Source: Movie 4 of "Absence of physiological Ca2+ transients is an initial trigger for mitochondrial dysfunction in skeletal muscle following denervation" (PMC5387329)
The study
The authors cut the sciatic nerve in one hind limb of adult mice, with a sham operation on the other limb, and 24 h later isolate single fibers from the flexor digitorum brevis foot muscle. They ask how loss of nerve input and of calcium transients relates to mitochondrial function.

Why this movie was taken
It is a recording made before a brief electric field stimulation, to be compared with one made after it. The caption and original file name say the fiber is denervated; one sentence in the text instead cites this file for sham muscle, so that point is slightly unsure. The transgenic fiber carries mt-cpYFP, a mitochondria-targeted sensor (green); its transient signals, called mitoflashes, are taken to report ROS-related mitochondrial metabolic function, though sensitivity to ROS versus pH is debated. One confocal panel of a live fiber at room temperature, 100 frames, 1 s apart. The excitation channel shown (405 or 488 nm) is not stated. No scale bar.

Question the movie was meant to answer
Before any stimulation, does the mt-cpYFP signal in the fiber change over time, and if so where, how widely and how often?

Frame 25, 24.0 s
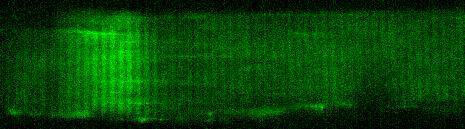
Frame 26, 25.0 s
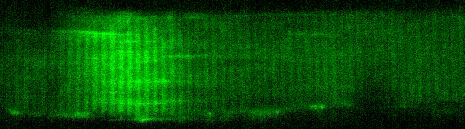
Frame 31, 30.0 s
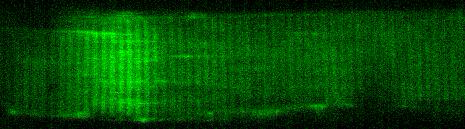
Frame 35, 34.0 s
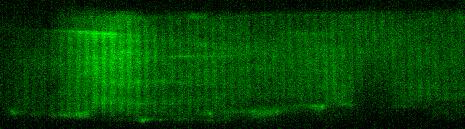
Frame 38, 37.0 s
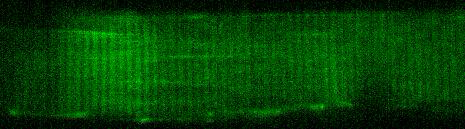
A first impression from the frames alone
One segment fires two giant, regenerating mitoflash-like events that each send out a slow wave, with no stimulus. Seen: mitochondria in about ten bands across nearly the whole fiber width surge together within one frame at 24 s and again at 43 s. Each time a front then moves toward the fiber's middle at about four bands per second at most, and slows. The rest of the fiber stays quiet. Known: flashes described in resting fibers are usually confined to small mitochondrial groups and do not simply spread to neighbours. Inference: many mitochondria are coupled by a local trigger or messenger (ROS, pH, small calcium leak, or physical connection), which would be a dynamic, propagating form of mitoflash, possibly linked to loss of nerve-driven calcium transients. One fiber cannot show that denervation is the cause.

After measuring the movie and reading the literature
Muscle mitochondria light up in spreading, retreating waves
In one unstimulated, denervated mouse muscle fiber, mitochondria in a segment flashed twice, about 19 s apart; both times the bright zone spread along the fiber at up to about four bands per second, stopped, and shrank back so that the last part to light dimmed first.

What cannot be settled here comes first. There is no voltage, calcium or pH channel, no scavenger, and one fiber with this full behaviour. Mechanism, and any link between propagation and nerve loss, remain untested.

What is seen is solid. In this unstimulated fiber, the mitochondrial sensor brightens across nearly the whole width of one segment, twice. At 24 s and again at 43 s the segment jumps, and the bright edge moves toward the fiber's middle, to 219 and then 253 px. With one band every 8.5 px, it travels at up to about four bands per second, then slows. The far half stays quiet and the image does not shift.

Three points were missed. The ignition is not abrupt: a weak rise grows from 21 s. The bright zone then shrinks back, so the last bands to light dim first, in 2 of 2 events; for event 2, fixed bands with the same noise would spread their dimming over at most 0.7 s, against 5.0 s observed. And the second event starts before recovery and reaches further. Two details go the other way: event 1's retreat flattens at its far end, and event 2 ends in a graded tail, not a travelling front.

The full pattern appears in 0 of 4 other movies. Denervated movie 1 has large recurring flashes whose recovery also creeps, in 4 of 5 decays, but its bands light together, so order is mostly untestable; across its whole left region the first side to light is also first to dim. A sham patch and a CsA patch also light in steps, so local spread is not a mark of denervation.

The best reading is coupled mitochondria passing a regenerative signal. The nearest known result is cardiac: waves of ROS-induced ROS release in which the last mitochondria to depolarize repolarize first (PMC2813265). A laser flash set those off, so scanning light may contribute. Electrical or physical contact (PMC3981180) is the main rival.

The paper appears to show this fiber as denervated in Fig. 2 A1-A3, counts larger and more repeated flashes, and mentions cell-wide waves. In what I read it never measures the front or its retreat. Earlier work described fixed units that do not simply spread at rest (PMC2946926).

So this is a real event, half-named by its authors: a new case of a known cardiac behaviour, in one fiber.

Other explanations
1. Focus, motion or display artefact. For: no structural marker. Against: quiet stretch flat, shift <=0.15 px, ordered front. About 3%.

2. Electrical or physical continuity of mitochondria. For: flashes spread between contiguous mitochondria in PMC3981180; graded, nearly simultaneous tail. Against: the front needs 2-3 s to cross about 10 rows. About 30%; may coexist with ROS.

3. Calcium wave as leader. For: it could recruit rows. Against: no contraction; resting flashes show falling mitochondrial calcium. Not measured. About 10%.

4. Laser-induced ROS as trigger or contributor. For: the cardiac waves were laser-triggered; this fiber is scanned throughout and bleaches. Against: sham fibers under the same protocol have smaller flashes. About 40% as contributor.

5. Independent flashes with a fixed gradient of timing, no coupling. For: bands with short delay and long duration could mimic retreat. Against: event 2 extends beyond event 1, and its off-time range exceeds the no-motion null; that null does not exclude a built-in timing gradient. About 7%.

6. Local damage near the dim end or from isolation. For: the precursor is there. Against: no abrupt event after stimulation, but movie 5 begins with that segment already bright and fading, so this is weak. About 20% as contributor.

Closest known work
Nearest: PMC2813265 (opened, passages). Cardiomyocyte waves and model, last depolarized first repolarized. Same order; differs in cell, probe and laser-flash trigger. What is left as new: that order, in mt-cpYFP flashes, in one denervated skeletal fiber.

PMC2946926 (opened, passages): resting skeletal fibers, discrete units up to 18 um2, same shape on recurrence, 'do not simply propagate to adjacent mitochondria under resting conditions'. Here the zone is much larger, moves, and grows between events.

PMC3981180 (opened, passages): OPA1-dependent spread between contiguous mitochondria; that propagation was not shown in muscle in the passages read.

PMC4589561 (opened, passages): in vivo muscle; neighbouring arrays ignite and extinguish synchronously, larger area in diabetic mice.

PMC8304904 (opened, passages): CypD overexpression gives more frequent flashes over larger areas in FDB fibers; no travelling front found.

PMC7642813 (opened, passages): same group's review; no propagation found by keyword.

PMC7519669 (abstract only): cardiac ROS-wave model.

PMC3157685: not in the open collection, not read.

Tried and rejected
Motion or focus: stable. Saturation and repeated frames: none that matter. Change of band set: same 8.5 px period. Scan order: four strips rise together. Amplitude-only explanation of the retreat: rejected for event 2 by a no-motion simulation; not simulated for event 1. General last-on-first-off rule: rejected, 0 of 4 other movies show it. Spread only in denervated fibers: rejected. My earlier flat statement that movie 1 recovers in the opposite order is narrowed: within its regions onset is simultaneous, so order there is untestable.

